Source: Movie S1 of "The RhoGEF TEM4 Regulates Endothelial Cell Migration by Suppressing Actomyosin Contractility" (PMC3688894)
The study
The authors use shRNA delivered by lentivirus to lower the level of TEM4, an activator of Rho family GTPases, or of the GTPase RhoC, in human umbilical vein endothelial cells (HUVECs), and test what these proteins do in cell migration.

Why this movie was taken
It is the control for the single-cell migration assay. The HUVECs carry a non-specific (NS) control shRNA with no exact match in the human genome. They were plated sparsely on a gelatin-coated dish, left to attach overnight and filmed in growth medium. It is a single panel of transmitted light in greyscale, with no fluorescent marker shown; the caption says bright field, the methods say phase with a 20x objective. Frames are 5 min apart for 2.5 h (31 frames), played at 5 frames per second. The caption gives the scale bar as 10 µm. In the study, cells that stayed in view, did not divide and did not touch another cell for more than three frames were tracked by their centre.

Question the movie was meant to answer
How do individual control cells move over 2.5 h, and how does the length of each path compare with the net distance from its starting point?

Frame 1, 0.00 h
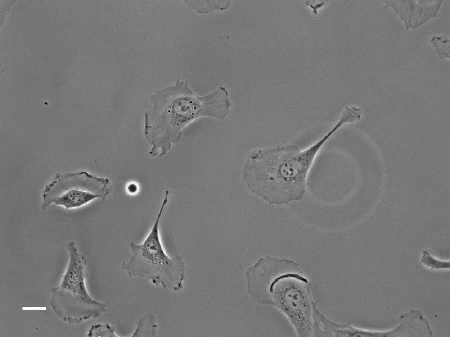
These are endothelial cells from a vein lining, plated too sparsely to form a sheet, so each must polarise and crawl on gelatin without steady guidance from neighbours. In crawling cells generally, Rac-driven actin assembly pushes out a thin lamellipodium, integrin adhesions grip the matrix, and Rho-driven actomyosin contraction pulls the body forward and frees the rear. TEM4 and RhoC belong to this Rho GTPase network. These cells carry the control shRNA, so they should show the baseline: how far a cell travels and how directly.

Most cells are already spread and many look polarised. Three have a broad, thin lamella opposite a narrow tail; in one, the long tail ends in a spread foot, which is probably still attached and may resist retraction or act as a second front. Another cell has a crescent lamella with its nucleus set far back, and dark, thickened margins there suggest ruffling. The cell with several protrusions has no clear single front and may be choosing between directions. A dark arc of even thickness beside one nucleus could be a dorsal ruffle, a membrane fold or a fibre on or in the cell; that cell also appears to touch a neighbour, which could exclude it from tracking. The small, round, haloed body is unspread, possibly a dead cell or fragment. Shape only predicts direction; no movement is shown yet.

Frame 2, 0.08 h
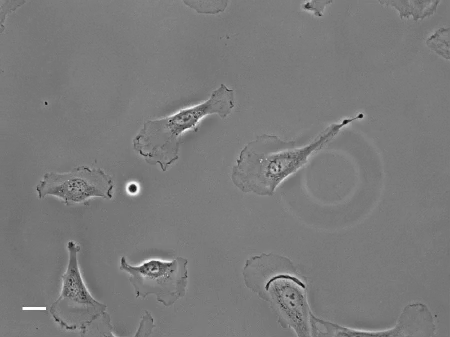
The control cells turn their polarity into movement within 5 minutes, and rear release accounts for the largest shape change. The cell with the slender trailing tail has lost it: the rear now forms a smooth, phase-bright edge, and the nucleus has moved about four-fifths of a scale bar toward the lamella. Adhesions at the tip probably let go under actomyosin tension that had built up along the tail.

The long-tailed cell is at an earlier stage. Its front and nucleus advance while the rear foot collapses to a thin, beaded strand with its tip still held, so the foot now looks like a failing anchor rather than a second front.

The undecided cell has withdrawn its upper lamella and kept two opposed ends, narrowing its options to one axis. In the crescent cell, the nucleus catches up with a front that barely advances, while small protrusions appear behind it, suggesting weaker polarity. The dark arc persists unchanged, which favours a lasting structure, a fold or a fibre, over a short-lived ruffle.

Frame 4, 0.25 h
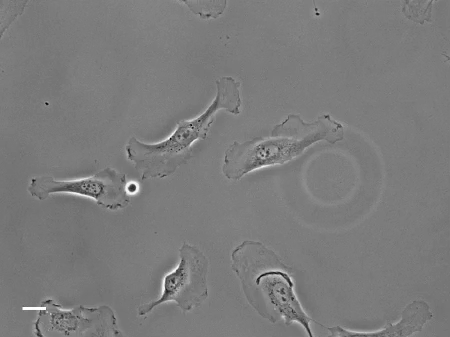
Rear release continues in these control cells, but it does not always leave a stable front-to-back axis. The long-tailed cell retracts its last strand by 0.17 h. By 0.25 h its former rear and flank carry fresh, thin lamellae, while the old front advances only slightly. The foot did fail as an anchor, but the earlier note was too quick to rule out a second front there. Releasing tension probably let Rac-driven protrusion restart. The cell near the scale bar follows a similar sequence: its tail recoils, the rear briefly bunches up and turns phase-bright, then it flattens with ruffles at the old rear.

Two cells steer. The cell that lost its slender tail swings its lamella roughly a quarter turn and forms a new tail opposite. The crescent cell gives up its first front and stretches along its length: its nucleus moves about two-thirds of a scale bar at right angles to its first step, and its new lamella reaches the haloed body by 0.25 h. Such turns should lengthen a path more than its net displacement.

The cell with the dark arc moves its front forward and tapers behind; its contact with the neighbour thins to a thread. The arc is carried along with the cell.

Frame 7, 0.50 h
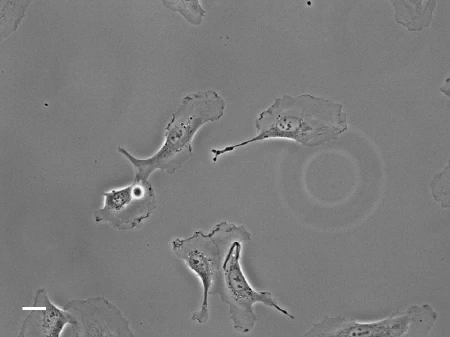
Two control cells swap front for rear, and collisions begin to influence where fronts form. The long-tailed cell ends its contest by reversing: its original front narrows steadily into a thin, beaded, still-anchored tail while the former rear and flank widen into the new front, and from 0.33 h its nucleus turns back by just over one scale bar. Its neighbour also reverses in shape, though its nucleus has hardly moved. Its far end collapses to a strand by 0.33 h, then regrows as a broad lamella, while the opposite end, touching the earlier crescent cell, thins into two tails.

That contacted cell has put its lamella around the haloed body by 0.33 h and then keeps the body close to its nucleus, so the body is probably stuck to its surface or being taken up. The cell stretches its own tail until 0.42 h, then recoils within 5 minutes, as expected if tension suddenly exceeded adhesion.

The steering cell meets the arc cell by 0.42 h, drops its old tail and turns roughly a quarter turn, so both ruffling fronts now face the same way. Contact may have suppressed protrusion where they meet, though it was already prone to turning. Both encounters could soon exceed the tracking limit. The arc bends into a hairpin without changing length much, fitting a fold or fibre compressed as its cell narrows.

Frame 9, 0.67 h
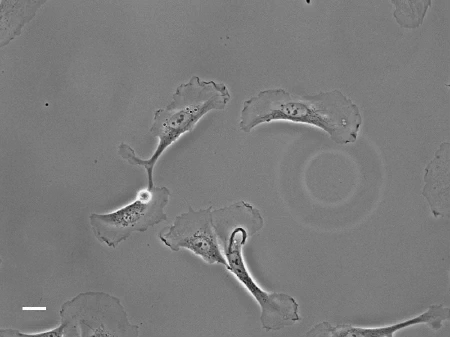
Tail release again reopens the choice of front. The long-tailed cell frees its anchored tail by 0.58 h, and a ruffling lamella replaces it within that 5-minute step. By 0.67 h two opposed lamellae flank a smooth, concave edge, probably held taut by contractile actin bundles, while the nucleus shifts sideways, away from that edge. The single front noted at 0.50 h was therefore only temporary. Freed tension and membrane may feed the new protrusion.

The arc cell also becomes two-ended: its rear processes merge into a broad lamella, stretching the body between them. Its arc opens into a rounder hook although the body narrows, which weakens the compression idea. Beside it, the steering cell draws in its tail and turns its front away from the contact, consistent with contact inhibition.

The reversing cell keeps advancing, its contact thinning to a strand while its other tail tip re-spreads. Both contacts have now lasted more than three frames, so these four cells probably fail the tracking rule.

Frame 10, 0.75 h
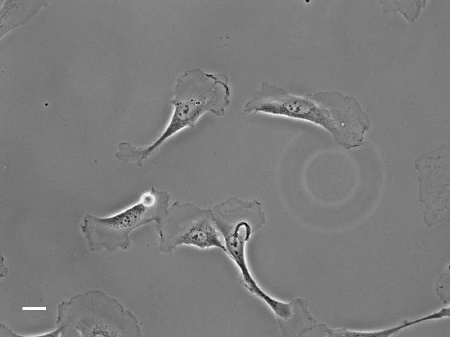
Contacts in this sparse population are short-lived and exchanged. The reversing cell's strand lets go of the cell with the haloed body and is absorbed into the remaining, still-spread tail foot. Its nucleus advances toward a ruffling front, so traction there probably overcame the weak attachment. The cell it leaves immediately meets another: its lamella and that of the steering cell close the gap between them, while its opposite end also advances. The steering cell's thick ruffle disappears from its leading tip as they meet, consistent with contact dampening protrusion, though ruffles come and go anyway.

The long-tailed cell starts to break its tie between two lamellae: one narrows and leaves fine strands, probably retraction fibres, while the other extends.

The arc cell stays two-ended. Its nucleus moves about half a scale bar toward the lamella beside the steering cell, approaching the hook and showing that the dark line is not rigidly tied to the nucleus. Its other lamella now appears to meet another cell, but that boundary is unclear.

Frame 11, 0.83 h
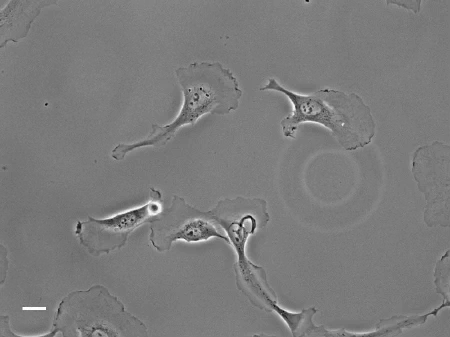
The control cells mostly sharpen their axes as opposing ends withdraw. The long-tailed cell breaks its tie: its losing lamella collapses into a narrow, still-attached tail while the nucleus advances toward the broad front. A small side protrusion appears at its concave edge, so Rac-type activity is probably not confined to the front. The reversing cell's ruffle flattens into a smooth fan, its nucleus advances and its tail foot shrinks, although small lamellae sprout along the tail.

At the new contact, the haloed-body cell withdraws and narrows, with a ruffle now at its opposite end. The steering cell instead extends into the vacated space with a dark, ruffled margin, which weakens the earlier idea that contact dampened its protrusion. The encounter looks asymmetric.

The arc cell's stretched stalk flattens into thin side lamellae, probably as tension drops and protrusion spreads along it. A second, fainter curved line meets the hook beside the nucleus; it is probably the hook's other arm passing along or over the nuclear margin.

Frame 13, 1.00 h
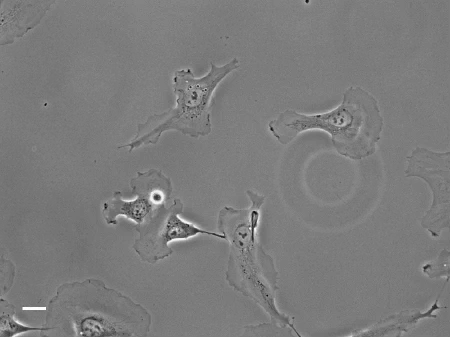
The axes that had sharpened prove short-lived, as fronts collapse and former rears or flanks protrude again. The reversing cell's smooth fan narrows at 0.92 h and by 1.00 h is a thin, pointed process. Ruffles and lamellae appear on its flanks and along its old tail, while its nucleus drifts slightly backward. Such reorientation adds little net displacement. The long-tailed cell frees its upper tail by 0.92 h, and its side protrusion joins a new rear lamella. Its nucleus still moves about one and a third scale bars toward the older front, so the new lamella has not redirected the body.

The haloed-body cell loses its outer lamella and moves toward the steering cell; a lamella grows around the round body. The steering cell also advances, stretching its link to the arc cell into a strand. The two nuclei end more than one scale bar closer, so contact is clearly not repelling both partners.

The arc cell widens around its nucleus, but its upper lamella narrows. At 0.92 h the hook's inner arm shows plainly beside the nucleus, and by 1.00 h the two arms close into a slender loop, as a flexible fibre or fold would when the cell around it is squeezed.

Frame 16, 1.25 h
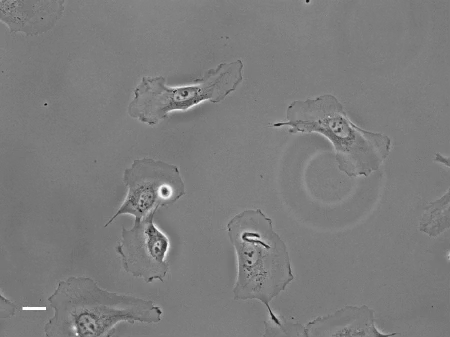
Tension and release again reset polarity, and the touching pair now points apart. The steering cell's nucleus moves about one scale bar away from the arc cell, stretching its strand until 1.17 h. By 1.25 h the strand has let go and the rear is rounded and phase-bright, as expected when traction overcomes a weak attachment. The haloed-body cell tapers on its outer side and fans out around the round body, which travels with it. The pair's fronts now face away from each other across a narrow bridge, which favours delayed contact repulsion over my 1.00 h reading.

The reversing cell withdraws its old tail by 1.08 h, protrudes on several sides, then becomes two-ended; its nucleus barely shifts, so much shape change yields little travel. The long-tailed cell's narrower lamella collapses to a spike while two others compete.

The arc cell retracts its upper process and widens. Its nucleus moves about one scale bar toward its shortening tail, opposite the new lamella. The hook swings across the cell while staying sharp, so a flexible fibre is as plausible as a fold.

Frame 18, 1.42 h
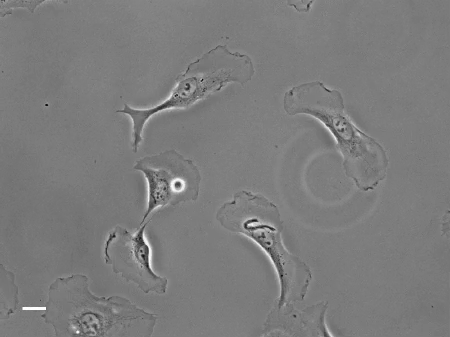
Most control cells convert competing protrusions into a single axis, and the joined pair keeps pulling apart. The reversing cell's losing lamella shrinks by 1.33 h and collapses into a forked, still-anchored tail by 1.42 h, while the opposite front broadens and its nucleus shifts slightly that way. This is probably protrusion stopping at the losing end while contractility draws it in.

The haloed-body cell drops its outer tail by 1.33 h and shows a taut, phase-bright rear behind a fan-shaped front. The steering cell moves oppositely and ruffles at its outer edge, and their bridge thins to a strand. This supports delayed contact repulsion, though mutual pulling is not excluded.

The arc cell backtracks: its nucleus moves about one scale bar toward the hook-side lamella, reversing the earlier step, so path grows without matching displacement. The hook keeps its sharp contour as the cell narrows, again suiting a flexible fibre.

The long-tailed cell absorbs its spike but keeps two opposed lamellae, and its nucleus hardly moves.

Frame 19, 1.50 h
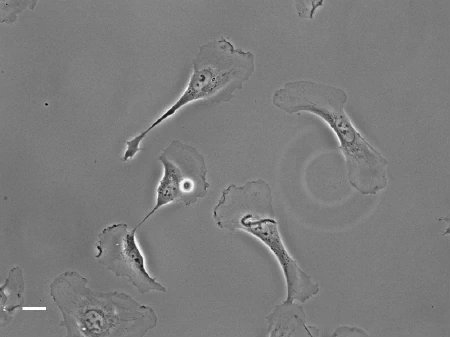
Tension straightens the control cells into clearer axes. The reversing cell lets go of one prong of its forked tail, and the tail pulls straight between the remaining anchored foot and the body. That is what a contractile strand should do once a second attachment no longer bends it. The nucleus advances about two-thirds of a scale bar toward a broad, ruffling front, so this cell now turns polarity into travel.

The joined pair moves further apart. The haloed-body cell's rear draws into a strand about twice as long, while the steering cell keeps ruffling at its outer edge and shifts the other way. Both cells crawl outward, probably stretching a link that still holds.

The arc cell extends its hook-side lamella, and its nucleus follows as the side lamella along its tail shrinks to a foot, continuing the backtrack. The hook travels with the nucleus, almost unchanged in shape.

The long-tailed cell extends one lamella by about half a scale bar without losing the other, so it mainly stretches and its nucleus barely moves.

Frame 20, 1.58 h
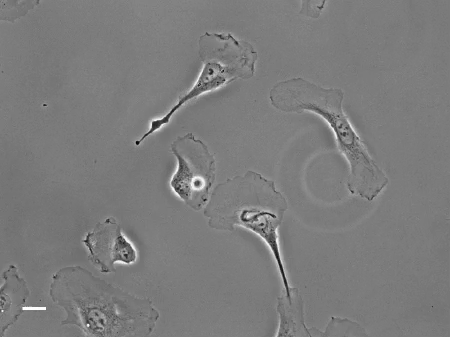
The joined pair finally separates, and rear release dominates this interval. The strand between the haloed-body cell and the steering cell is gone, and both rears are now short, rounded and phase-bright, as expected when contractile tension outlasts a weak link. The steering cell has also lost its other tail, leaving its nucleus at the very back behind a ruffling front. Outward pulling by both cells probably broke the link, with or without contact repulsion.

The freed haloed-body cell moves about half a scale bar and meets, or nearly meets, the arc cell's widening lamella. The arc cell's ruffles there have flattened, while its tail foot collapses to a thin strand still reaching the neighbour behind it. Its hook bends into a looser curve with a free-looking end, favouring a flexible fibre over a fold.

The reversing cell's tail foot shrinks to a bead and knobbed tip drawn forward nearly one scale bar, so that anchor has slipped or released as the nucleus advances. The long-tailed cell remains two-ended, its nucleus almost still.

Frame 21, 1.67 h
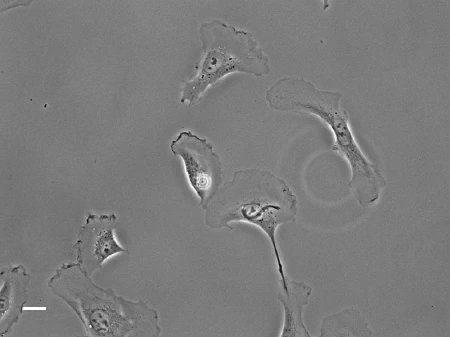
Rear release now lets the reversing cell recover its length: its anchored tail recoils about two and a half scale bars within 5 minutes and flattens into a small, ruffled rear lamella. Its front advances about half a scale bar, with a similar nuclear shift, so most of the tip's displacement is elastic or contractile recoil rather than whole-cell travel. The tail had slipped at 1.58 h but not fully released.

The haloed-body cell, now touching the arc cell, tapers at the contact and ruffles strongly at the opposite end. That fits contact-biased repolarisation, although a weaker ruffle was already there. The arc cell's lamella stays spread and its nucleus moves forward beside the hook, so the response is one-sided.

The steering cell's nucleus moves almost one scale bar away from its old partner, leaving a taut, concave rear, and its lamella reaches the large neighbour. The long-tailed cell stays two-ended, with a small flank protrusion.

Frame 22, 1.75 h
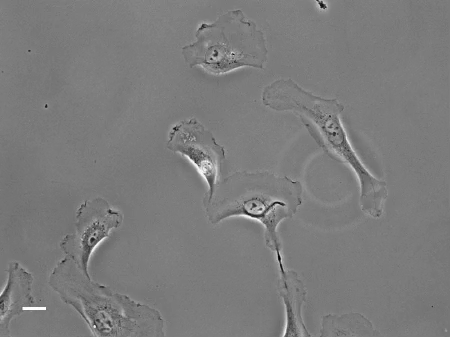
The control cells convert rear or contacting ends into tails while protruding elsewhere. The long-tailed cell begins to break its two-lamella tie: its nucleus moves about half a scale bar toward one lamella, and the other end's stalk narrows behind a still-spreading foot. A thin lamella now fills the formerly concave flank, so Rac-type protrusion probably extends there as tension is redistributed.

The haloed-body cell advances about half a scale bar and stretches its contact into a longer tail along the arc cell, strengthening the case for repolarisation away from contact. The steering cell likewise tapers where it meets the large neighbour; its rear corner is absorbed and a ruffling front forms at the opposite end.

The reversing cell draws in the ruffled rear lamella formed at 1.67 h, leaving a smooth rear behind a broad fan. Its nucleus moves only about a third of a scale bar, so reshaping exceeds travel. The arc cell re-spreads along its upper tail while its nucleus barely shifts; the dark fibre curves around the nucleus.

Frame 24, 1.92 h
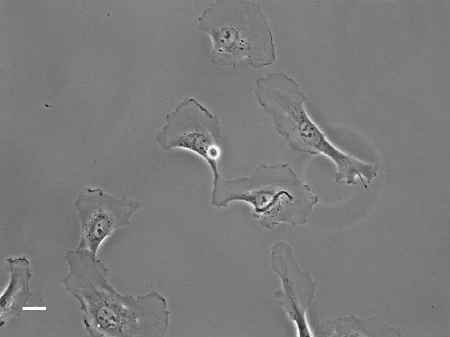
The long-tailed cell turns two opposed axes into travel, and it does so before its rear lets go. Its nucleus shifts about half a scale bar toward the winning lamella by 1.83 h, while the losing foot narrows but still holds; in the next 5 minutes the foot recoils about one and a half scale bars, leaving a ruffled, forked end with a thin, dark spike, as the nucleus moves another two-thirds of a bar. The foot may have slowed the body, but it did not prevent the move, so traction at the front probably began it.

The arc cell keeps its lower tail attached to the neighbour until 1.83 h, then loses it by 1.92 h and spreads a lamella there. Its other end tapers at the haloed-body cell, so its axis turns sideways. The neighbour's lamella advances into the vacated space. The haloed-body cell still crawls away on a stretched tail, its round body now sharply spherical.

The reversing cell's nucleus also advances about one scale bar, but its smooth rear flattens and protrudes, so the single front is loosening. The steering cell draws its dark ruffle out into a pointed corner as its nucleus shifts nearly half a bar.

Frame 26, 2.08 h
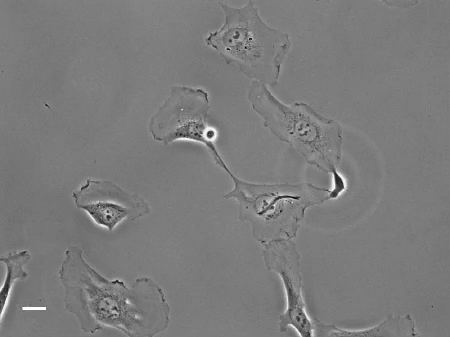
Rear release again moves one control cell, while turning fronts and new contacts crowd most of the others. The steering cell stays tethered to the large neighbour at 2.00 h, then lets go by 2.08 h. Its tail snaps into a short, phase-bright rear, and across the interval its nucleus advances about two-thirds of a scale bar, as expected when stored contractile tension outlasts adhesion.

The reversing cell abandons its upward run: by 2.00 h its ruffled front has swung toward the long-tailed cell, and its nucleus then turns through about a right angle to follow. The long-tailed cell stalls. Its front meets or nearly meets that turning lamella at 2.00 h and narrows, while ruffling lamellae spread along its flanks. Its rear foot contracts into a compact, thick knob without a matching nuclear step, so the clean travel noted at 1.92 h did not last. Contact may have dampened the front.

The arc cell extends toward that knob and meets the advancing lower neighbour. The haloed-body cell keeps crawling away, and its tail draws the arc cell's corner into a taut point. The dark structure straightens, further favouring a flexible fibre.

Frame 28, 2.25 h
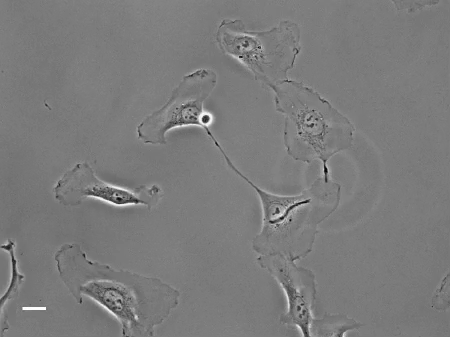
Attached ends now stretch, narrow or split rather than simply let go, so lasting anchors shape how these control cells move. The haloed-body cell crawls about half a scale bar away from the arc cell, and its tail roughly doubles in length to a beaded thread that still holds. The arc cell's corner is drawn taut and its side lamella there is lost, while its nucleus shifts the other way and a lamella spreads opposite, suggesting both cells load the link.

The long-tailed cell's thick knob thins to a strand by 2.17 h, its contents probably drawn into the body, which spreads as the nucleus moves nearly half a scale bar. Its front tapers, then re-widens against the reversing cell by 2.25 h, weakening my idea that contact dampened it.

The steering cell loses its single front again: its lamella notches by 2.17 h and splits into two opposed ends, stretching the body. Its larger neighbour instead fills its notch into one broad lamella behind which a smooth, phase-bright flank forms.

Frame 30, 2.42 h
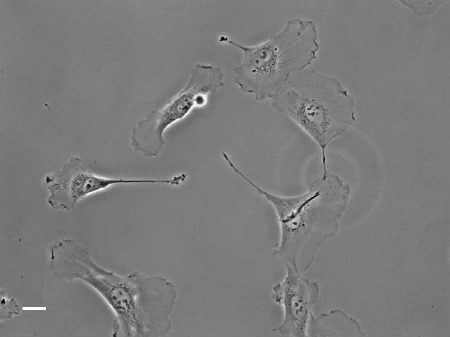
Tail formation now drives most of the travel in these control cells, and the longest link gives way. The thread between the haloed-body and arc cells is taut at 2.33 h and parted by 2.42 h, and the arc cell keeps most of it, so calling it simply the haloed-body cell's tail was probably wrong. The haloed-body cell loses its drawn-out corner and becomes a two-ended spindle. The arc cell's nucleus moves about one scale bar away, but its remnant stays long and straight, probably still gripping the gelatin.

The steering cell breaks its tie: one end thins into a long tail while its nucleus moves nearly one and a half scale bars toward the other. That tail's tip moves outward too, so the losing end was still extending as it thinned. The reversing cell likewise draws one end into a knobbed tail, and its nucleus advances almost one scale bar as its opposite lamella extends against the long-tailed cell.

The large neighbour's single lamella has not lasted: it is notched into two while its nucleus barely moves.

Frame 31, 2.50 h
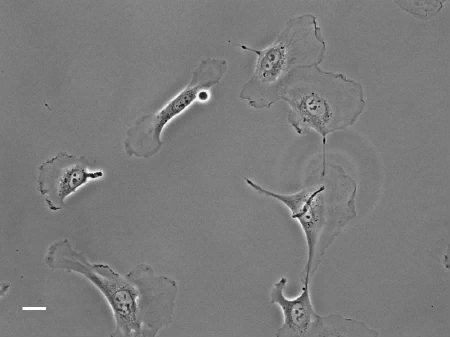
Rear release ends the movie, and again it shortens cells more than it moves them. The steering cell's tail recoils about three and a half scale bars into a thick, phase-dark stub, while its nucleus advances only about two-thirds of a bar behind a wide, ruffling front, much the same step as while the tail was still held; stored contractile tension probably outlasted adhesion at the tip. The reversing cell's tail also pulls in, leaving a speck that may be a torn-off adhesion remnant.

The arc cell's remnant tip slips inward about one and a half bars, so my 2.42 h idea that it still gripped the gelatin needs limiting: it yielded. Its nucleus moves the same way, and the lower neighbour is drawn into a strand toward it. The long-tailed cell sprouts a ruffled lamella on its previously taut flank as its rear link thins.

The haloed-body cell extends slightly at both ends and barely travels. Across the movie, frequent repolarisation and backtracking make paths much longer than net displacement: followed by their nuclei, these five cells end about 3 to 6 scale bars from where they began after paths of about 10 to 14.

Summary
Sparse control endothelial cells polarise, crawl and repolarise on gelatin. Known crawling mechanisms explain this as Rac-driven lamellipodia, integrin grip and Rho-driven contraction; the movie shows only the resulting shapes and movements. By 0.08 h nuclei were moving toward lamellae and tails were detaching. Freed rears often protruded again, so polarity was repeatedly reset. The long-tailed cell reversed by 0.50 h when its first front became a tail, barely moved from about 1.08 to 1.67 h while two-ended, and set off again before its losing foot recoiled at 1.92 h. The reversing cell shuttled: after about 5 scale bars of path it was under one bar from its start at 1.42 h, then ran steadily until 2.00 h and turned about a right angle. The arc cell backtracked around 1.25–1.50 h.

Contacts formed, stretched into strands and broke: the steering and haloed-body cells separated by 1.58 h, the haloed-body and arc cells by 2.42 h. At 2.50 h the steering cell's tail recoiled far more than its nucleus moved. Around 16 detachments, nuclei averaged 0.47 bar in the 5 minutes before, 0.53 during and 0.45 after (0.39 overall). Motility is active but uneven, and letting go of the rear brings no clear surge, so rear attachment is not shown to be what limits most advances.

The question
Cells move in bouts, turn and backtrack, so paths greatly exceed net displacement. Nuclei followed by hand in every frame give net/path of about 0.30 for the long-tailed, arc and steering cells (net 3.0–4.6 scale bars, path 10–14.5), 0.42 for the reversing cell (4.5 of 10.8) and 0.56 for the haloed-body cell (6.3 of 11.3), the straightest. Sampling every 10 minutes barely changes these ratios. All five touch others beyond the tracking limit, so they may not represent the tracked set. The bar's calibration needs checking: well-spread cells here span three to five 10 µm bars, whereas a control cell in the study's actin movie spans nearly eight of its own.

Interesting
1. Tail release is sometimes followed by protrusion at the former rear (long-tailed cell 0.25 and 0.58 h, reversing cell 1.67 h, arc cell 1.92 h), but the steering cell's rear stays smooth after releases at 0.08, 1.25, 1.58 and 2.08 h. In sparse HUVECs, Rho is active in retractions and absent from protrusions (PMC11378911), so a spent retraction may permit local Rac activity; why cells differ is unknown. Cut tails by laser while imaging Rac and Rho biosensors, with and without ROCK inhibition.

2. Contact responses are asymmetric and delayed. The haloed-body cell tapers at its contact with the arc cell and crawls away (1.67–1.92 h), while the arc cell initially stays spread; the connecting strand then persists until 2.33 h. This may be contact repolarisation opposed by adhesion, or simply pulling. Moderate confidence. Image VE-cadherin and Rho activity in controlled two-cell collisions, with VE-cadherin blockade.

3. The arc cell carries a dark line that bends from arc to hook to S-curve, is almost straight at 2.33 h and kinks again by 2.50 h. Its length along the curve stays at 1.7–2.0 scale bars while its ends move from 0.6 to 2.0 bars apart, so a flexible fibre of fixed length, internalised or on the surface, is likelier than a membrane fold. Confocal stacks with membrane dye and a cell-impermeant surface label, or correlative electron microscopy, would tell.

